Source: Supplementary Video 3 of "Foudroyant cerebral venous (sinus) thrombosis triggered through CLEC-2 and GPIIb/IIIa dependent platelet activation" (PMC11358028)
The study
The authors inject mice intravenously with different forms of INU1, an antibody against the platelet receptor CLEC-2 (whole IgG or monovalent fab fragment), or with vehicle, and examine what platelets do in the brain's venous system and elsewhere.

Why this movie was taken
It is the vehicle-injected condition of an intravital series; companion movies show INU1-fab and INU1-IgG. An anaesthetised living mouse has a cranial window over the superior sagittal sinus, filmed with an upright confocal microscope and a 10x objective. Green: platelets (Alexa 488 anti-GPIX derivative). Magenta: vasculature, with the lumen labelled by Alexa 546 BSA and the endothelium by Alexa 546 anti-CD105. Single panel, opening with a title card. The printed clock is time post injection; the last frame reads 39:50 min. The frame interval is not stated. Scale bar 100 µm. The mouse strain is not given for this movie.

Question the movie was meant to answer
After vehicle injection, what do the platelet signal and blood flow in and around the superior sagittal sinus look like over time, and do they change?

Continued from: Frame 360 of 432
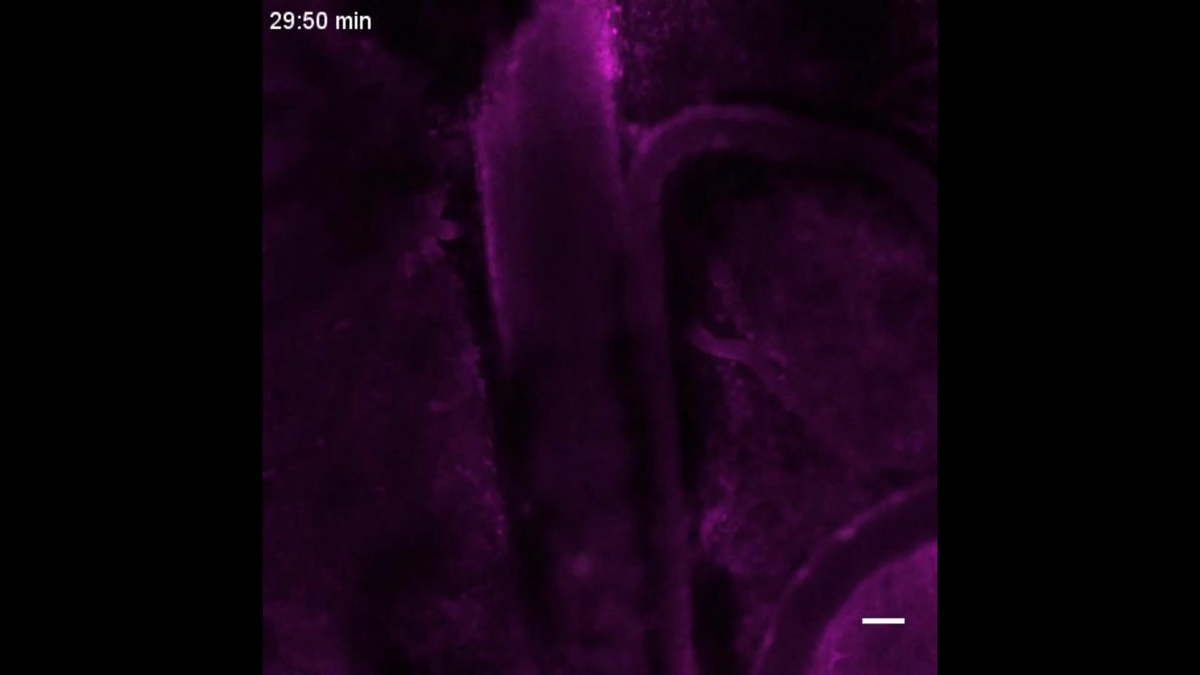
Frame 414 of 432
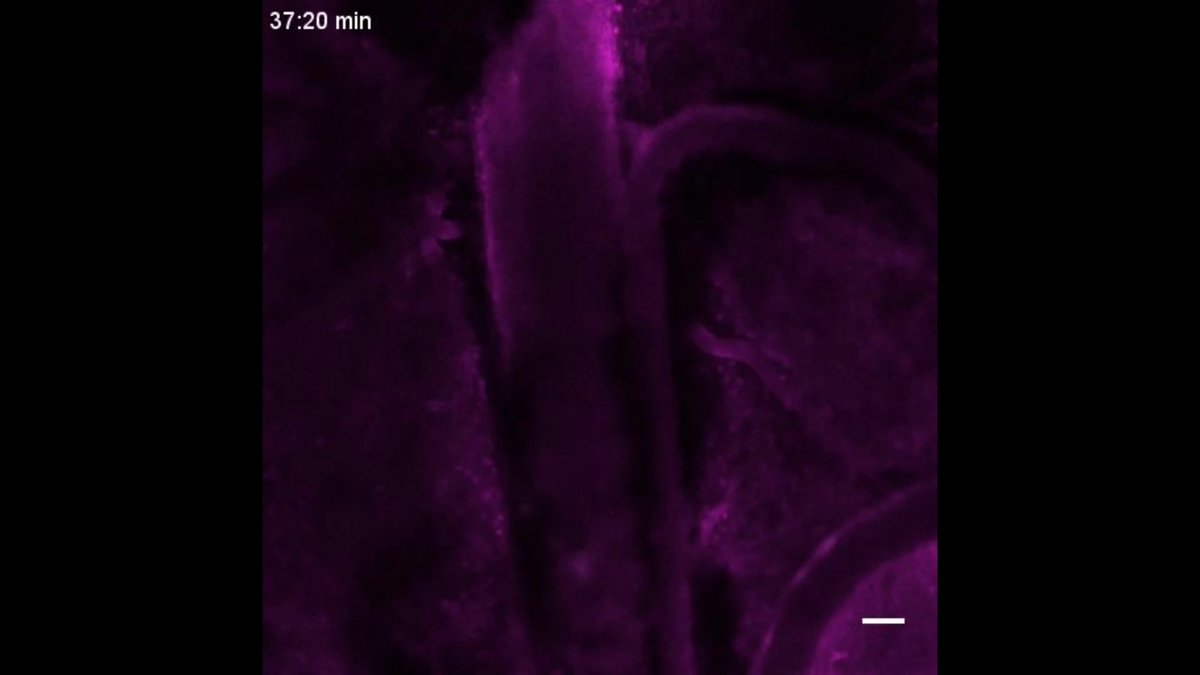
The labelled tissue on both sides of the sinus begins to brighten, the first sign that vascular label is accumulating outside the vessels. From about 31 minutes, and faster after about 35, a smooth haze builds in two roughly matching bands along the lower two thirds of the sinus, each within about 200 µm of it, and reaches about 16 percent above its half-hour level. The sinus lumen and narrow vessel stay level and tissue farther out does not brighten, so an overall change in illumination or detection is unlikely. Albumin seeping into the dura is the likeliest cause: dural vessels include fenestrated, non-barrier segments that let intravenous tracers out (PMC8281977). Drift could contribute, but the fine structures stay largely in place while the haze rises. The speeding up could mean that the window or laser is irritating the dura, which is a guess.

The platelets do not respond visibly. No new GPIX deposit forms on the wall or at the junction, and the pale patch in the lower sinus keeps its size. The vessels keep their calibre. A bright spot in the large curved vein's wall softens into a streak, probably through slight tissue movement. Albumin and CD105 labels share a fluorophore, so shed or leaked antibody could add to the haze. Flow remains unmeasured.

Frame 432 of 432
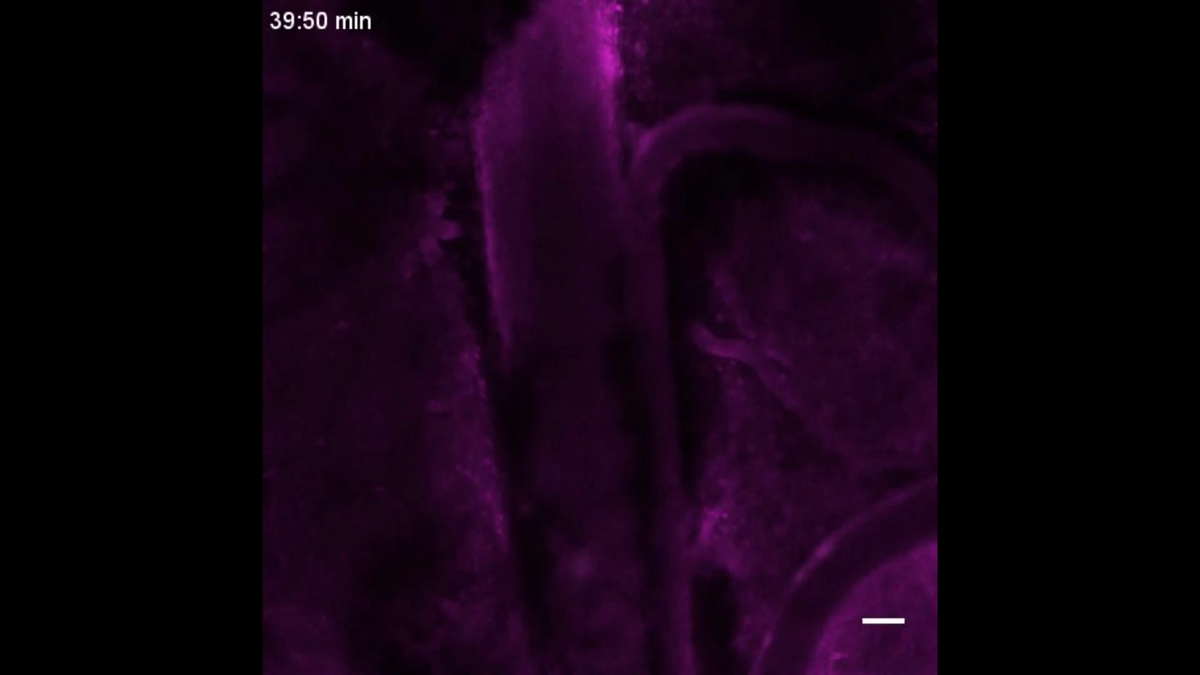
The tissue flanking the sinus keeps gaining vascular label to the end, so that by nearly 40 minutes both bands are 25 to 30 percent brighter than at half an hour, while the sinus lumen and the narrow vessel hold steady. The rise far exceeds frame-to-frame flicker and has not levelled off. It most likely reports continued seepage of labelled albumin into the perisinus dura, either normal for its permeable vessels or increased by the preparation; the movie cannot tell which. A contribution from drift is not excluded.

The platelets end the recording as they began, with no distinct GPIX-marked deposit on the sinus wall or at the vein junction. The pale patch in the lower sinus stays in place, about 50 µm across, without growing or spreading. A small aggregate present before filming or autofluorescence could explain it, but a growing thrombus is unlikely.

The sinus and veins keep their calibre. Without a CLEC-2-directed antibody, anaesthesia, window, labels and laser together provoked no visible thrombosis or vessel distension. Any platelet build-up in the companion movies would therefore be hard to blame on the preparation alone, whereas leakage beside the sinus could not be credited to the antibody without comparison. No moving cells were resolved, so open, stable vessels are only compatible with continued drainage.

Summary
The superior sagittal sinus collects venous blood from the brain's surface. Intact endothelium normally keeps circulating platelets quiescent, and vehicle provides no antibody to cluster CLEC-2. From 0:00 to 39:50 the platelets formed no new GPIX-marked deposit in the sinus, on its wall or where the curved vein meets the narrower vessel. A pale patch about 50 µm across in the lower sinus was present from the first frame and neither grew nor moved; it may be a small earlier aggregate or autofluorescence. The sinus, roughly 300 to 350 µm wide, and neighbouring veins kept their calibre.

The vascular signal stepped up across the field at 0:05 with fine structures unchanged, probably a change in detection, and then faded slowly, mostly by about 22 minutes, through bleaching. Slow tissue drift probably moved a dark gap, a thin line beside it and bright wall edges at the junction into or out of the section. From about 31 minutes, label built up in the tissue on both sides of the sinus, reaching 25 to 30 percent above its half-hour level, while the lumen stayed level. Albumin seeping into the dura is the likeliest reading.

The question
The movie answers partly. For platelets, the answer is fairly clear: no build-up appears between 0:00 (frame 145) and 39:50 (432). In the companion INU1-fab movie, with the same labels, bright GPIX deposits grow and spread through the sinus, so the label can report thrombi; in the companion INU1-IgG movie they stay small. Both companions show GPIX spots in their first minute and this movie shows none as distinct, so its platelet display may be less sensitive, and single adherent platelets or small, brief aggregates could be missed.

For flow, the movie does not answer. No moving cells are resolved, so speed, direction and constancy are unknown. Open vessels of stable calibre, without distension, are only compatible with continued drainage. One mouse cannot show how typical this is.

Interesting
First, label accumulates beside the sinus from about 31 minutes without any antibody against CLEC-2. Dural vessels include fenestrated segments permeable to intravenous tracer (PMC8281977), so this may be normal seepage, or irritation by the window or laser; drift in depth is an alternative. Confidence is high for the rise, moderate for leakage. Depth stacks, a second tracer of different size and imaging with less light would test it.

Second, curved-vein wall label falls by about 60 to 70 percent from 9:00 to 39:50 and the lumens by about half; earlier comparison is limited by saturated walls. Wall-bound dye may bleach in place while circulating albumin is replenished, which would indirectly support flow; CD105 antibody internalisation, shedding or drift could also contribute. Confidence is moderate for the difference, low for its cause. Separate fluorophores and local photobleaching with recovery would test it.

Third, the upper sinus keeps a broad bright margin around a dimmer core. Separate tributary streams might remain layered, but red-cell absorption or oblique sectioning is at least as likely. Confidence in layering is low. Labelled red cells or tracer beads, with depth stacks, would map the streams.

Fourth, small puncta persist beside the sinus and near the dark gap, where the late haze is also strong. They could be border-associated macrophages that took up albumin, CD105-positive microvessels or autofluorescence. Confidence is low. CD206 or LYVE1 labelling and imaging before dye injection would distinguish these.

